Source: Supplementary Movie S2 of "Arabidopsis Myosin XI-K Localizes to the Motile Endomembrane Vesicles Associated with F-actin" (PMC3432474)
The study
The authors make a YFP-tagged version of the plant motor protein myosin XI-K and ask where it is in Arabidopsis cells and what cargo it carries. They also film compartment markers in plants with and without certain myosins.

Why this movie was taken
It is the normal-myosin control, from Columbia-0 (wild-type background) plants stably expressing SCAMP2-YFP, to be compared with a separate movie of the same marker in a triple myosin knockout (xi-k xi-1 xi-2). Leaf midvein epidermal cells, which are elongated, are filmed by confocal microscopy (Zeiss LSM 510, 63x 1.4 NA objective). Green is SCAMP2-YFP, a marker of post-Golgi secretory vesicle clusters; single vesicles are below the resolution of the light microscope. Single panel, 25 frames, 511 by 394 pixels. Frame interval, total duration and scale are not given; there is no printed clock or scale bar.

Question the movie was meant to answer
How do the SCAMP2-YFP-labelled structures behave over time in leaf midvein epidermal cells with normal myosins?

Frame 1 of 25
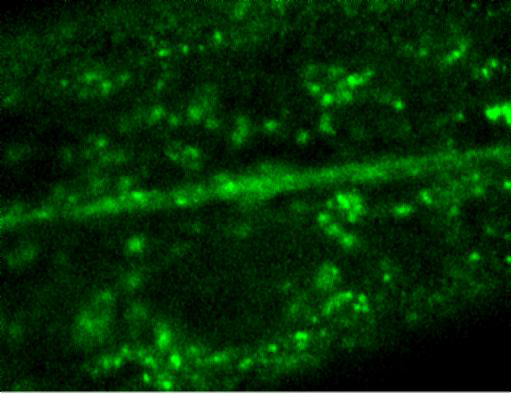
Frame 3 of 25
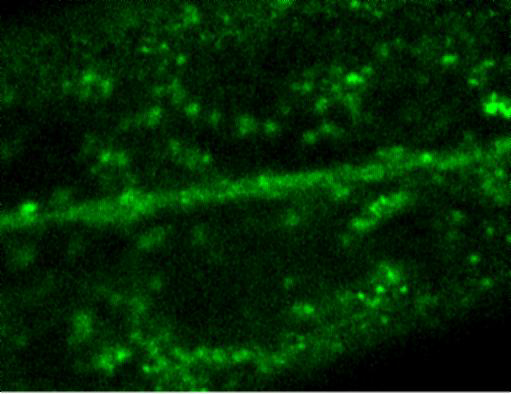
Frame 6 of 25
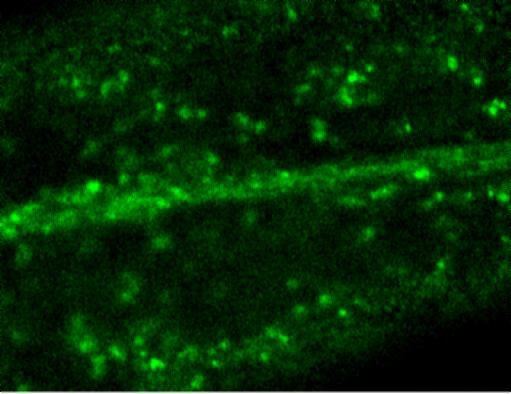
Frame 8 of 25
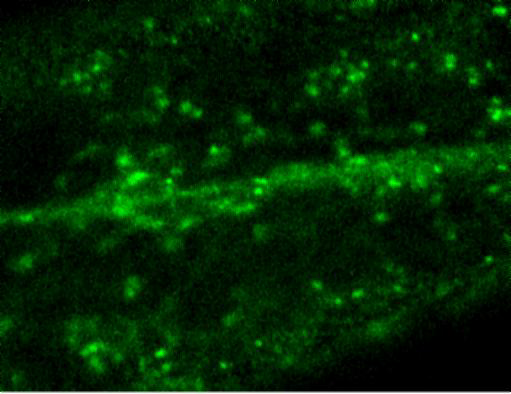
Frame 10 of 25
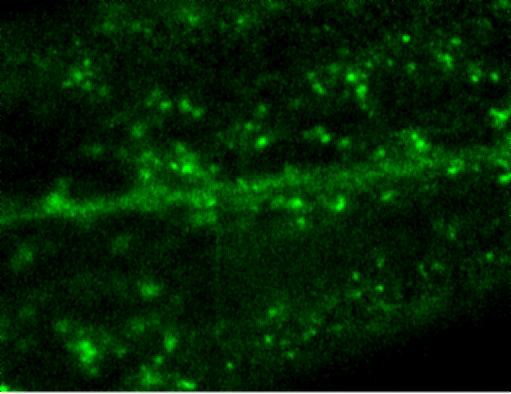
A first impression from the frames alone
A parked SCAMP2 body turns, becomes compact, then leaves along the strand as the strand shifts toward it. Seen in frames: a diffuse, elongated body stays in almost the same place from about frame 1 to 16. Its long axis is steep or oblique around frames 4-5 and 9-12, then nearly parallel to the strand by frames 14-15. It looks compact and brighter at frames 16-18, then probably advances in uneven steps through frame 25, where it resolves into about three bodies. Its departure overlaps the period when the strand moves sideways toward this flank. In frame 7 a short arm of labelled cytoplasm had already reached from the strand to about this body, but it did not leave then. The notes report the turning and the later travel separately and do not link them to a long hold. Inference: the body is tethered or lies in slow cytoplasm, and is recruited when a moving strand brings actin bundles or faster flow to it. Under that reading, lateral movement of the strand would be a way of collecting stationary secretory compartments. Turning parallel to the axis beforehand could be a sign of engagement with a filament, or of shear.

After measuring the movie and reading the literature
Parked vesicle cluster leaves as a strand nears
In a normal plant cell, one cluster of secretory vesicles sits still for 16 frames, turns, brightens and then moves off as a strand of cytoplasm shifts towards it, but three neighbours move along the same side of the cell without touching the strand, so the strand is not needed to start such movement and its role for this cluster is untested.

The central question, whether the strand causes a parked vesicle cluster to leave, cannot be settled here. There is one body, one plane, no actin or flow marker, and the order of contact and departure depends on where the strand edge is drawn.

What is seen is sound. A SCAMP2-YFP body beside the strand stays within a few pixels through frames 1-16, apart from a merge with a strand arm in frame 7. It is oblique in frames 11-13 (45, 43, 30 degrees) and near the strand direction in frames 14-15 (-12, 6). Other early angles are patchy, and in frame 11 it looks two-lobed, so the turn may be two clusters rearranging. It compacts in frame 16 and advances unevenly from x=24 to x=148 by frame 25; one link, 19 to 20, is less certain. The strand shifts toward this flank by about 25-35 px over frames 14-25.

Most brightening comes while the body is still parked: corrected light rises from about 550 to 950 between frames 11 and 12. Other spots do not sharpen then, so movement in depth or arrival of another cluster is likely, but these cannot be separated.

On contact, a bright-edge definition leaves the body 22 px clear at its first step in frame 17, merging by frame 19. A faint-edge definition has them joined already in frames 14-15 and 17-18 by a dim haze. That second timing fits the first reader's idea, as do the fastest steps on merging.

Against the idea as a general rule, 3 of 3 neighbours followed move along this flank without contact. B travels in frames 13-20 with 35-53 px of dark space at every threshold; C pauses, then runs, 57-85 px away; A drifts in frames 1-6, 18-43 px away, with faint haze in two frames. Only C is a clear pause-then-leave case, and only for three frames. The single early contact, in frame 7, was not followed by departure.

Uniform flow does not explain it either: the body stays parked while A drifts, and another body stays parked while B moves. The reading I keep is ordinary stop-and-go movement, about 50%, with possible help from the strand.

Other opened movies offer no comparable case. The source paper reports only reduced long-distance movement in the knockout. PMC4591342 already proposes that still cargo travels on entering a stream; PMC13680970 quantifies long holds and short runs. What is left is a single suggestive example of a strand approaching a parked body.

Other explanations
1. Recruitment by the moving strand (first reader). FOR: strand moves toward the body; faint labelled cytoplasm reaches it from frame 14, and speed is highest on merging. AGAINST: 3 of 3 neighbours move without contact; contact in frame 7 was not followed by departure; with a bright-edge definition the first steps precede contact. About 25% as cause for this body; not required in general.
2. Movement in depth brings the body into focus and into a faster layer. FOR: brightening while parked, not a whole-field change. AGAINST: nothing decisive without depth data. About 15% as cause of departure; about 60% as cause of the brightening, the main alternative being arrival or fusion of another cluster.
3. Different objects before and after. FOR: frame 7 merge, flux jump at 11-12, ambiguous link 19-20. AGAINST: near-continuous positions in frames 15-19 and an isolated bright spot. About 10%.
4. Turning as filament engagement or shear: the turn is seen, the meaning is untested; the body is nearly round on leaving.

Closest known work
Nearest: PMC4591342 (passages read; same laboratory). It states that passively carried organelles and vesicles 'travel only when they enter the cytoplasmic streams', leaving many nearly immotile. Same: still cargo that moves on joining a stream. Differs: in the passages read, no single-body hold, turn and departure and no sideways strand shift. Left as new: only one example in which a strand shifts toward a parked SCAMP2 body around its departure.
PMC13680970 (passages read): Nicotiana organelles spend 2-7% of time in linear motion and 50-60% wiggling; tests active, indirect and hydrodynamic models. Same: long holds, short runs. Differs: Golgi, mitochondria, peroxisomes, ER.
PMC2504477 (passages read): fast organelle tracks coincide with transvacuolar actin; cites stop-and-go Golgi (Nebenfuhr 1999, not opened).
PMC13012880 (opened): no match for words searched.

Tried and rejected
My own first claim that this body leaves before the strand arrives: withdrawn, because it fails with a faint strand edge. A flank-wide onset of flow: not shown, since A drifts while the body stays parked. Drift or global focus step: not supported. Automatic linking to compare departure rates with and without contact: loses moving bodies, so not usable; this needed rate comparison remains undone. Strand load speed by correlation: peaks 0.05-0.12, uninformative. Same-place partners one frame later, knockout 46% vs wild type 29%: frame interval and scale unknown. Local registration of upper areas: unreliable in the 'mid' box.

